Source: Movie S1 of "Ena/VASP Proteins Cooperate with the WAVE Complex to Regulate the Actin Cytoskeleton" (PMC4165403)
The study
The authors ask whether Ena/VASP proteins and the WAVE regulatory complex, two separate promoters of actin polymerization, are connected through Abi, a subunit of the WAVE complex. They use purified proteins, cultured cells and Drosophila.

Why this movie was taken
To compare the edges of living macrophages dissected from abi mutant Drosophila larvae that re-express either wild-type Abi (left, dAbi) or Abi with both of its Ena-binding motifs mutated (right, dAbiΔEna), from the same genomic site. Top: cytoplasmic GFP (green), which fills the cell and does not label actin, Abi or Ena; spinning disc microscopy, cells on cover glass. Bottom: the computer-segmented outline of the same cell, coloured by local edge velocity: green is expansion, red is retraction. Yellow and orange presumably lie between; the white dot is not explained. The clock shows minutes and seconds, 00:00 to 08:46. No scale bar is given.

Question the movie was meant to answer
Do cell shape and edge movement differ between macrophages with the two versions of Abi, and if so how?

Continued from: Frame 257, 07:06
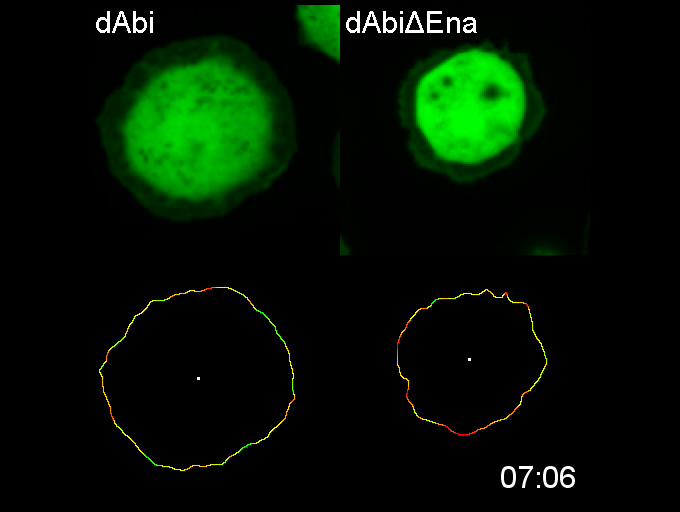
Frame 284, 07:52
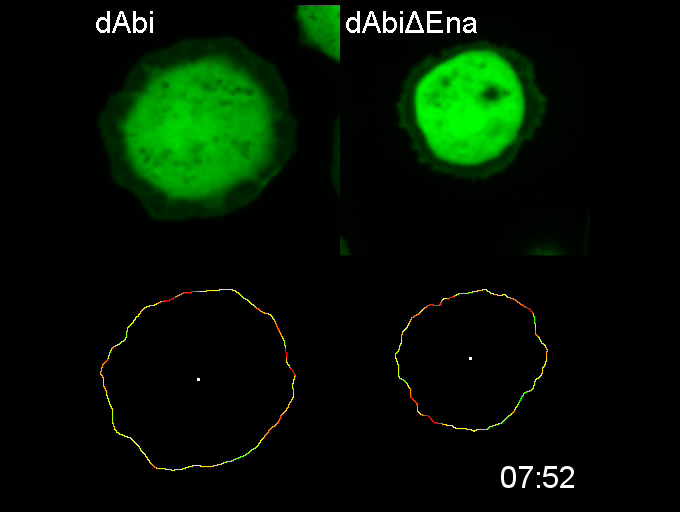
The dAbiΔEna cell shifts its activity around the rim instead of regrowing the lost front. The bottom withdraws until about 07:30, and retraction then lingers at the lower-left corner while the lower-right flank advances slowly and the left margin edges outward. Sheet also fills in around the short upper-right points, and the outline there smooths as the shoulder pushes out. In the GFP the skirt now carries fine points around much of the cell, along both advancing and retreating stretches. Jaggedness therefore does not mark withdrawal alone, and fits uneven filament elongation or patchy adhesion.

The dAbi cell keeps its rim smoother between broader corners. Its upper-right flank advances until about 07:42 and the right margin then pulls in by 07:52, again withdrawal after advance. The bottom right moves out and fills its shallow hollow, while the flank just above retracts and regains a bright fold, so folding stays tied to local withdrawal. The lower-left corner sharpens, then stalls, and the top left slips back. Neither centroid shifts appreciably.

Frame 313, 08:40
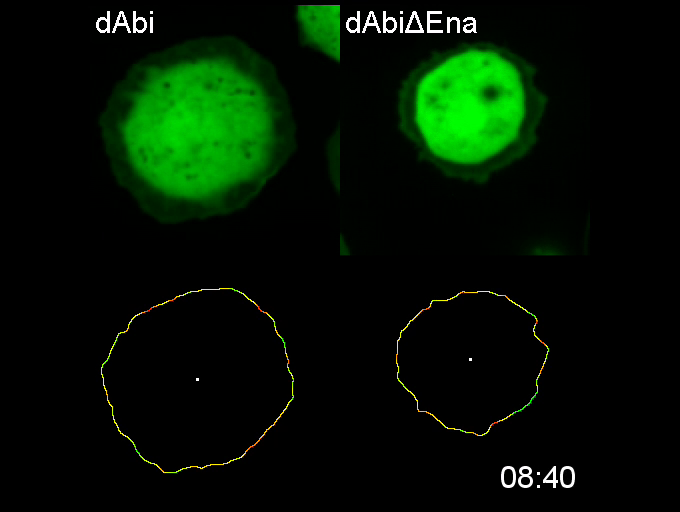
The dAbiΔEna cell again protrudes as a mixture of sheet and points. Its lower-right flank advances for most of the interval, so coordinated advance still lasts tens of seconds without Abi's Ena-binding motifs. The bottom, however, grows into a narrow corner from about 08:16 while the edge beside it withdraws, so protrusion helps make this point. A notch opens between the upper-right corner and the right-hand point, and the left skirt fills in and loses its fine points, so jaggedness can be reversed locally.

The dAbi cell exchanges broader stretches of edge: advance fills the upper-left and lower-left hollows as the top left flattens. On the right, withdrawal moves up the flank and advance follows behind it, suggesting any refractory state is brief.

Across the movie, the lasting contrasts in this pair are dAbi's broader spread and generally smoother rim. Coupling Ena to WAVE probably promotes both, but these two cells alone cannot prove it.

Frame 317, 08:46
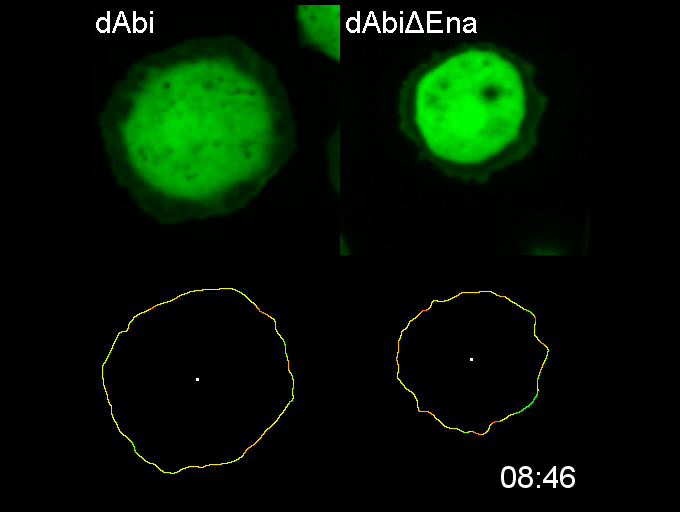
Neither macrophage changes shape appreciably in these last six seconds, as expected when edge movements play out over tens of seconds. The dAbiΔEna cell still advances along its lower-right flank, while its narrow bottom corner stops growing and its tip perhaps begins to slip back. That would fit another short-lived protrusion ending as a point, but the movement is too small to be sure. The dAbi cell continues slow advance into its lower-left hollow, with little movement elsewhere and no shift of its centroid.

Both cells therefore end with active edges, so uncoupling Abi from Ena has not frozen the lamellipodium. Both edges do move only about half as fast as in the first minute, perhaps because the cells settle or suffer from the light. Branched-actin assembly probably continues through WAVE and Arp2/3, while poorer Ena recruitment or activity at the edge could leave the sheet narrower and more ragged. Melanoma cells without any Ena/VASP likewise have much narrower lamellipodia that protrude about a third more slowly, without a clear loss of persistence (PMC7239657). In this pair, average edge speed is nearly the same in the two cells, so a difference in speed needs many cells to judge.

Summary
From other work, WAVE activates Arp2/3 to branch actin and push the edge, while Ena elongates filaments; Abi can link the two. Actin, WAVE and Ena are not imaged here, so this mechanism is inferred.

The dAbi macrophage keeps a broad, continuous lamellipodium throughout. A lower front dominates from about 00:22 to 01:10, then gives way to several fronts (01:42). From then until about 07:00, protrusion and the withdrawal behind it mostly travel round the rim in one sense, counterclockwise as shown, at very roughly 40° per minute, while the cell body does not rotate to match.

The dAbiΔEna macrophage starts with a narrow, patchy skirt and long spikes; its one wide lobe collapses by 00:42 and most spikes are lost by 01:42. It still builds sheet: its upper and right skirt, then its lower right, raise the spread area by about 11% between 01:07 and 02:36, a left lobe advances from about 02:55 to 03:50, and much of the lower skirt from about 06:06. Each gain is partly withdrawn. By 08:46 its skirt is nearly continuous but narrow and ragged.

Both edges stay active, slowing to about half their early speed, with advance and withdrawal nearly balanced and little net displacement.

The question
Partly answered. Shape differs clearly in this pair. The dAbi cell covers about 1.6 times the area (if both panels share a scale), and its thin fringe makes up nearly half of its footprint against a little over a third in the mutant, which needs no scale. Its rim is smoother throughout; the mutant is most pointed at 00:00 and remains more jagged at 08:46.

Edge movement differs less. Average edge speed is almost equal, and both edges reverse within tens of seconds. Mutant advances more often break into points (02:50, 04:34), yet some are broad (02:06, 06:22). Protrusion passes sideways in the mutant too (04:04), but without a steady direction. One cell per genotype cannot separate the mutation's effect from cell variation or spreading stage. In fly embryos, macrophages lacking Ena keep nearly normal lamellipodial area but lose actin bundles and move slowly (PMC6432709), so the smaller sheet here should not be put down to Ena loss without more cells.

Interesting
1. The mutant's long spikes shorten from the start and the last goes by about 03:36; the early loss comes while spread area is falling. Many may be retraction fibres from an earlier withdrawal, rather than filopodia caused by the mutation. Moderately sure, since some later points formed by protrusion. Test: image membrane and actin from first attachment onward.

2. In the dAbi cell the edge pattern circulates in one sense for about five minutes; in the mutant the sense varies. This suggests WAVE-based waves whose regularity might depend on the Abi–Ena link, though a narrower skirt or cell-to-cell variation could also explain it. Sure of the dAbi pattern; its cause and link to genotype are guesses. Test: measure circulation in many cells, with tagged WAVE and Ena, and alter tension osmotically.

3. In the dAbi cell, bright rim folds are commoner where the edge has been withdrawing, trailing it by roughly 10–20 seconds, and often fade as it turns outward (01:42, 05:50). The mutant forms arches beside withdrawing edge at 03:36, but the link is not clear across its rim. Weak adhesion or fast retrograde flow could lift the sheet. Fairly sure of the dAbi association, unsure of the cause. Test: actin speckle imaging with labelled adhesions, plus myosin inhibition.

